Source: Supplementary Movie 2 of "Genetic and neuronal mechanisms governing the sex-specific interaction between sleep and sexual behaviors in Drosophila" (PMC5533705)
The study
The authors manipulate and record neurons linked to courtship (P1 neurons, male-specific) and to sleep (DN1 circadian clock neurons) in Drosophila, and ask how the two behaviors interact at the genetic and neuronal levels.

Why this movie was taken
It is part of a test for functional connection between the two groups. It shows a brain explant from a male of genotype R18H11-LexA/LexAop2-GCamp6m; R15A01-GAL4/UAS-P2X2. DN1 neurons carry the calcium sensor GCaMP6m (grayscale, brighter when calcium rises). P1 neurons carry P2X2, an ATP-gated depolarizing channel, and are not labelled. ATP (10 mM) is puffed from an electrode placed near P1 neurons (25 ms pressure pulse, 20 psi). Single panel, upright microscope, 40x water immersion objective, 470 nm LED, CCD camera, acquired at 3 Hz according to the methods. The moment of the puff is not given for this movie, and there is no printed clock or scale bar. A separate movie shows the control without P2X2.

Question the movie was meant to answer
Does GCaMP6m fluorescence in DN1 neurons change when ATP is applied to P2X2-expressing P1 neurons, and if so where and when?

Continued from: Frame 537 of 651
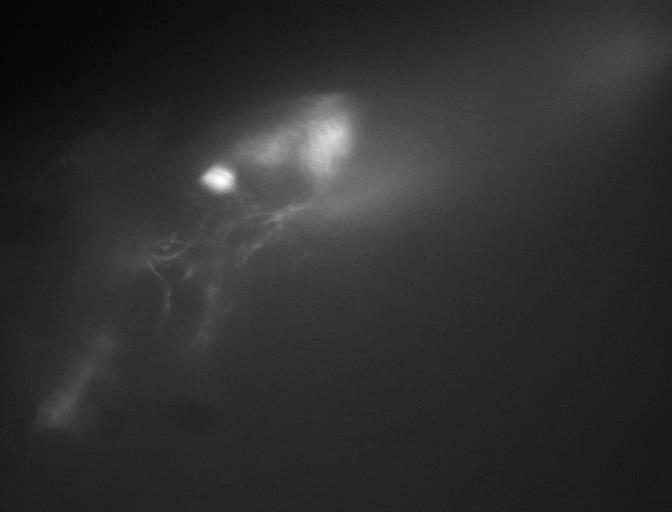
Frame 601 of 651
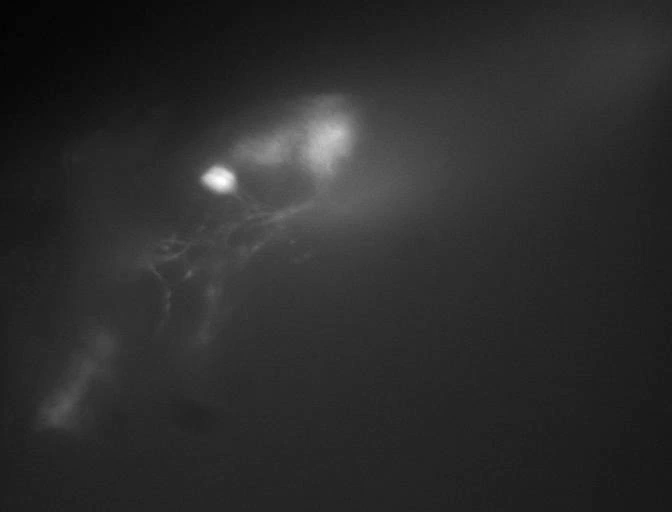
The neighbouring DN1 neurons continue their slow descent, about 190 s after the ATP label appears if movie frames keep the 3 Hz rate. Over these 21 s GCaMP6m in the large soma group and middle patch falls by roughly another 6 to 9% of baseline, with no second rise, and remains about 10 to 30% above the pre-ATP level. The haze along the tract falls further, to about 115%, and the branch point loses much of its added contrast. Calcium is probably still being cleared as drive on these cells wanes.

The originally focused soma reaches its pre-ATP level or slightly more during the same period, so a general loss of sensor by bleaching is not the main cause of the dimming elsewhere. Its neurite becomes a clear line into the tract. The side branches keep about twice their original contrast while the tract does not, so their gain is probably partly a lasting focus shift rather than sustained calcium.

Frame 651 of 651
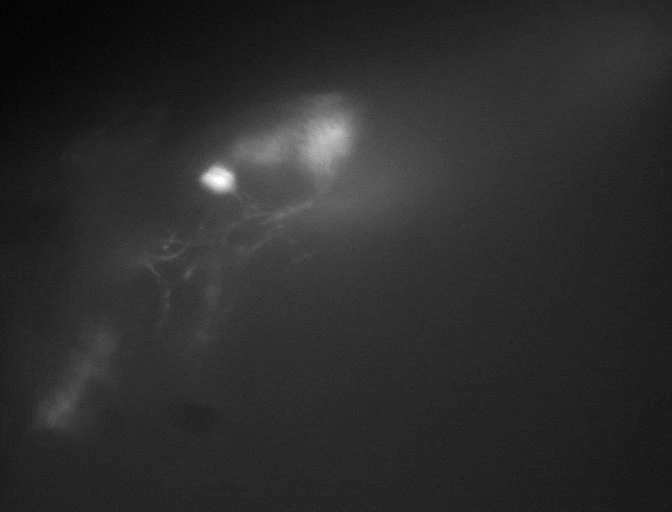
The neighbouring DN1 neurons end the recording still easing toward their pre-ATP calcium level, about 207 s after the ATP label appears if movie frames keep the 3 Hz rate. Over these last 17 s GCaMP6m in the large soma group and middle patch falls by about 7 to 9% of baseline, ending roughly 0 to 20% above the start. The haze along the tract and the branch point also come down, to within about 15% of baseline. The originally focused soma stays at about its pre-ATP level, so calcium clearance, not bleaching alone, probably drives the decline.

Taken together, the movie shows no prompt DN1 response and then a slow two-part change: a shared calcium fall beginning about 66 to 70 s after ATP, deepest at about 90 to 115 s, followed by a rise that overshoots in the neurites and neighbouring somata at about 145 to 155 s. Slow inhibition followed by rebound or delayed excitation would fit, through an indirect route from P1. One brain cannot exclude a spontaneous network event, pH effects or some focus contribution.

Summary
P1 neurons promote courtship, and DN1 clock neurons help time sleep. ATP should open P2X2 in P1 cells, and any influence passed on to DN1 should change GCaMP6m there. Times assume 3 Hz and run from the "+ATP" label, which appears at about frame 31. Each frame is displayed relative to its brightest cell, so DN1 signal has to be judged against unlabelled tissue. Read that way, DN1 calcium only drifts slightly for about 65 s. It then falls in all visible DN1 somata and neurites from about frames 230 to 240: the neighbouring somata bottom at about 55 to 60% of the pre-ATP level near frames 303 to 315 (about 90 to 95 s), and the focused soma at about 25% near frame 373 (about 114 s). The teardrop-shaped neighbour recovers early. From about frame 410 the whole group rises steeply; neurites peak at frames 463 to 471 (about 145 s) and neighbouring somata near 490 (about 153 s), at roughly 125 to 145% of baseline. They then decline slowly, while the focused soma only returns to about its starting level.

The general glow that seems to swell near frame 303 is mainly the display compensating for dimming DN1 cells.

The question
Yes, GCaMP6m fluorescence in DN1 changes after ATP, but late and in two directions: first a shared fall, then a rise above baseline, led by neurites. No prompt response is seen. In the control movie without P2X2, read the same way, the somata only drift down by about a quarter, with no deep trough and no rebound. This makes an effect through P2X2-expressing P1 neurons plausible, though part of the early decline may be shared with the control. The delay favours an indirect or modulatory route; a later paper describes P1 as both upstream and downstream of DN1, with connections that appear indirect (PMC7609064). P1 activity is not recorded, and one brain per condition cannot exclude a spontaneous network event.

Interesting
1. DN1 calcium falls deeply before it rises. The focused soma keeps its width while losing about three quarters of its signal, so defocus alone is a poor explanation. Slow inhibition of tonically active cells, followed by rebound, would fit; a pH change could also dim the sensor. I am confident of the fall, less so of its cause. Patch recording from DN1, blocking inhibitory receptors, and a calcium-insensitive fluorescent protein would separate these.

2. DN1 cells leave the trough at different times: the teardrop cell starts at about 91 s, while the focused soma is still low at 114 s. This could mean different inputs or excitability, though sharpening of the teardrop cell shows some focus change. Confidence is moderate. Volumetric imaging of identified DN1 cells would test it.

3. Neurites brighten and peak before the neighbouring somata in the rebound, by roughly 5 to 10 s. This could reflect synaptic input arriving on the arbor, or simply faster filling and clearing in thin processes. Confidence is moderate for the order and low for the mechanism; the side branches stay about twice as contrasty at the end, so focus contributes. Tetrodotoxin or receptor knockdown in DN1 would test synaptic relay and modulation.

